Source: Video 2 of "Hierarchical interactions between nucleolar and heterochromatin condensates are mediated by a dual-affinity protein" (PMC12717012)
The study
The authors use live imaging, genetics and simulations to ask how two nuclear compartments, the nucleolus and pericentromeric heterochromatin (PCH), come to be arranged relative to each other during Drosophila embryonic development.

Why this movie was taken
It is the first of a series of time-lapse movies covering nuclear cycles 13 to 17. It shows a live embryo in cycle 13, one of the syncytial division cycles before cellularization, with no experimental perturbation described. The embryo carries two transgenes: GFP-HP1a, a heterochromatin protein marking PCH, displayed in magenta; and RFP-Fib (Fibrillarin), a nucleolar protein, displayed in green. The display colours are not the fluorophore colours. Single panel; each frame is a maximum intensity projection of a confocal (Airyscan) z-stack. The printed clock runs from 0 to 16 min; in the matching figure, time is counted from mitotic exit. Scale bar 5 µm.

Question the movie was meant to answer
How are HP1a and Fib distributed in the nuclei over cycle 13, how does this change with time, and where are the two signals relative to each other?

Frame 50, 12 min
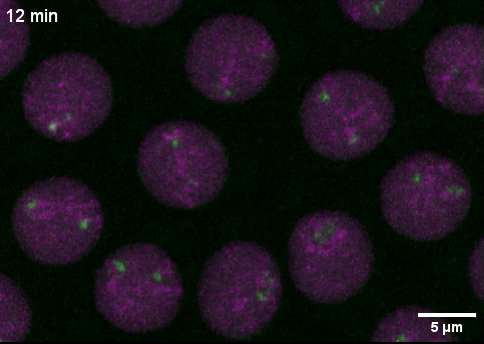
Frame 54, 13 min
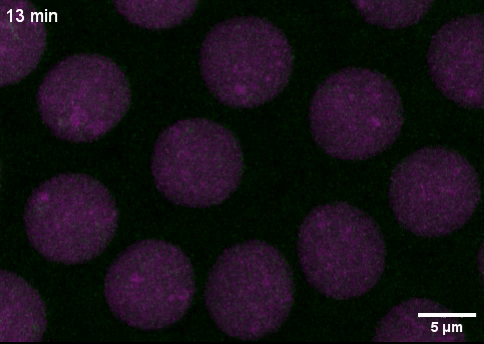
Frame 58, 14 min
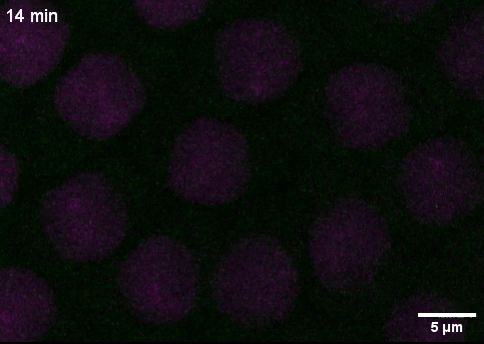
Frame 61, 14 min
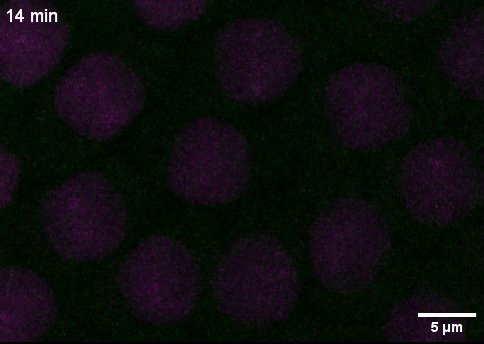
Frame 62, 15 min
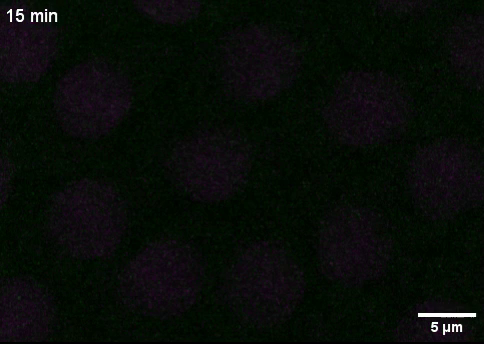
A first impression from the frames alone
The last HP1a patches to dissolve lie at or beside former nucleolar sites. Seen: by 13 min most nuclei have an almost even HP1a pool, but several keep one or two weak patches. Judged by eye against the nuclear centre, about four of the five clearest patches lie near a Fibrillarin body of the 12 min image, and one does not. In the close-up nucleus a Fibrillarin haze still borders the patch, and a fainter HP1a smudge remains at 14 min, nearer the nuclear centre. This extends note 12, which reported at least one such case. Inference: nucleolus-adjacent heterochromatin may hold HP1a longer than other PCH, through local protection from mitotic kinases, denser methylation near rDNA or slower unfolding. The association formed at 8–11 min would then have a functional consequence even though PCH does not surround the nucleolus. Alternatively, the largest PCH domains simply fade last and happen to be near rDNA.

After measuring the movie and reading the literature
Last heterochromatin patches lie loosely near nucleoli
In one fly embryo entering mitosis 13, six of nine nuclei kept one weak heterochromatin-protein patch, and five of those six patches lay within 1.5 µm of where a nucleolus had been a minute earlier, but this was not significantly closer than the heterochromatin already present at that time.

At the end of cycle 13, HP1a leaves pericentromeric heterochromatin and Fibrillarin leaves the young nucleoli. The reader proposed that heterochromatin beside the nucleolus lets go last. The decisive comparison does not establish this: late patches are not significantly nearer Fibrillarin than the HP1a foci present a minute earlier (p=0.117).

The late patches themselves are real. Frames 50-61 are only three distinct images. At 13 min, six of nine complete nuclei each have one patch above 5 robust SD; five are clearly beyond noise. Three of six lie within 1 um of a 12-min Fibrillarin body and five of six within 1.5 um. Fibrillarin bodies appear displaced by a median 0.63 um between 11 and 12 min, so 'at' the nucleolus cannot be told from 'on the same side'.

Some tests favour a bias. Patches are nearer than after rotation about the nuclear centre (p=0.018) and nearer than 10- or 11-min HP1a foci (p about 0.015). But HP1a and Fibrillarin already overlap at 10 min. Allowing for starting brightness, radius and nucleus, foci nearer Fibrillarin keep slightly more HP1a, with permutation p from 0.02 to 0.12 for 12-min foci and 0.005 to 0.29 for 11-min foci. Whole-map overlap of 12-min Fibrillarin with 13-min HP1a is not significant (p=0.17). Starting brightness does not clearly predict survival, so that alternative is unproven too.

Other movies give no clear repeat (0 of 3). In the one cycle 15 nucleus, the 68-min HP1a maximum coincides with Fibrillarin, which fits the claim; but at 70 min Fibrillarin is compact while HP1a is a smear, and at 72 min the last HP1a patch is roughly 4.4 um away. In the one cycle 16 nucleus, the 76-min HP1a strip lies roughly 1.6 um from Fibrillarin, within the cycle 13 range, and at 78 min HP1a is nearly even with a faint speck not far from Fibrillarin: ambiguous. Cycle 14 nuclei leave view before dissolving; in Fig. 1b Fibrillarin remains at 79 min after HP1a has dispersed.

The paper says only that both condensates dissolve in mitosis. Staged loss of Rif1 from satellites is known in S phase.

I infer that shared territory plus minute-scale sampling most likely explains the pattern. A weak cycle 13 delay near rDNA is not excluded. No mechanism was tested. Deciding needs fast 3D imaging, focus size, more embryos and rDNA-less cycle 13 embryos, none available here.

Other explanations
1. Selective HP1a retention beside rDNA in cycle 13 (about 15%). For: rotation p=0.018; partial rho -0.21 to -0.52 from 12-min foci. Against: p=0.117 versus 12-min foci; covariate p up to 0.12 (12 min) and 0.29 (11 min); six patches, one embryo; the cycle 15 nucleus ends with HP1a far from Fib. Kinase protection, denser methylation and slow unfolding are untested. PMC5963817 places abrupt HP1a accumulation, and HP1a binding to the 359-bp satellite (next to rDNA in the source paper's map), in S phase 14, which argues against a dense 359-bp HP1a domain in cycle 13.
2. Chance plus registration error in a 2D projection (about 20%). For: distances 0.5-1.8 um against 0.63 um median displacement; one image per minute; z lost; own-nucleus HP1a maps at 12 and 13 min match only modestly (0.42 versus 0.327 mismatched), and rotation cannot be recovered. Against: rotation p=0.018.
3. Largest or brightest foci fade last: not supported for brightness (rho -0.02, p=0.89 from 11 min; 0.12, p=0.47 from 12 min), though poor registration could hide it; size was not measured.
4. Bleed-through or compression making false patches: unlikely. Fib is almost gone at 13 min and patches do not coincide with Fib residuals. Dark holes in the HP1a display at bright Fib sites at 11 min, faint at 12 min, may bias starting brightness beside Fib.

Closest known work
PMC12717012 (source, opened): nearest; same movie, reports that both condensates dissolve and that pericentromeric DNA adjoins rDNA. Left as new: only the loose position of the last HP1a patches in cycle 13.
PMC5963817 (opened, passages): Rif1 leaves different satellites on an orderly schedule, including loss from 1.686 in cycle 13; differs in protein (Rif1), phase (S phase, not mitotic entry) and no nucleolar marker in the passages read.
PMC11217351 (opened, passages): live HP1a-GFP in cycles 13-14 and H3K9me2/3-dependent clustering; no mitotic dissolution order or nucleolar position in the passages found.
PMC9245680 (abstract only): Rif1 hubs disperse abruptly satellite by satellite; same caveat.
PMC12187998 (abstract only): Drosophila Non3 mutations and chromatin/heterochromatin organisation; the abstract shown gives no dissolution timing.
The papers the source cites for mitotic dissolution (refs 22 and 40, Strom 2017 and Falahati) were not found in the open search, so absence from print is provisional.

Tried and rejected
Rotation-corrected registration: best-fit correlations for mismatched nuclei (0.40-0.54) overlap those for true pairs (0.40-0.62), so rotation cannot be recovered. Direct Fib13-HP1a13 map overlap: returned nan because some nuclei had no Fib above threshold; replaced by the local Fib test. Weaker 13-min peaks to raise n: rejected, noise peaks nearly as common. Automated maxima in cycle 15/16 crops sometimes landed on neighbours or outside the target; only values agreeing with the viewed frames were used. My first reading that cycles 15 and 16 both speak against the finding was too strong: cycle 16 is ambiguous.

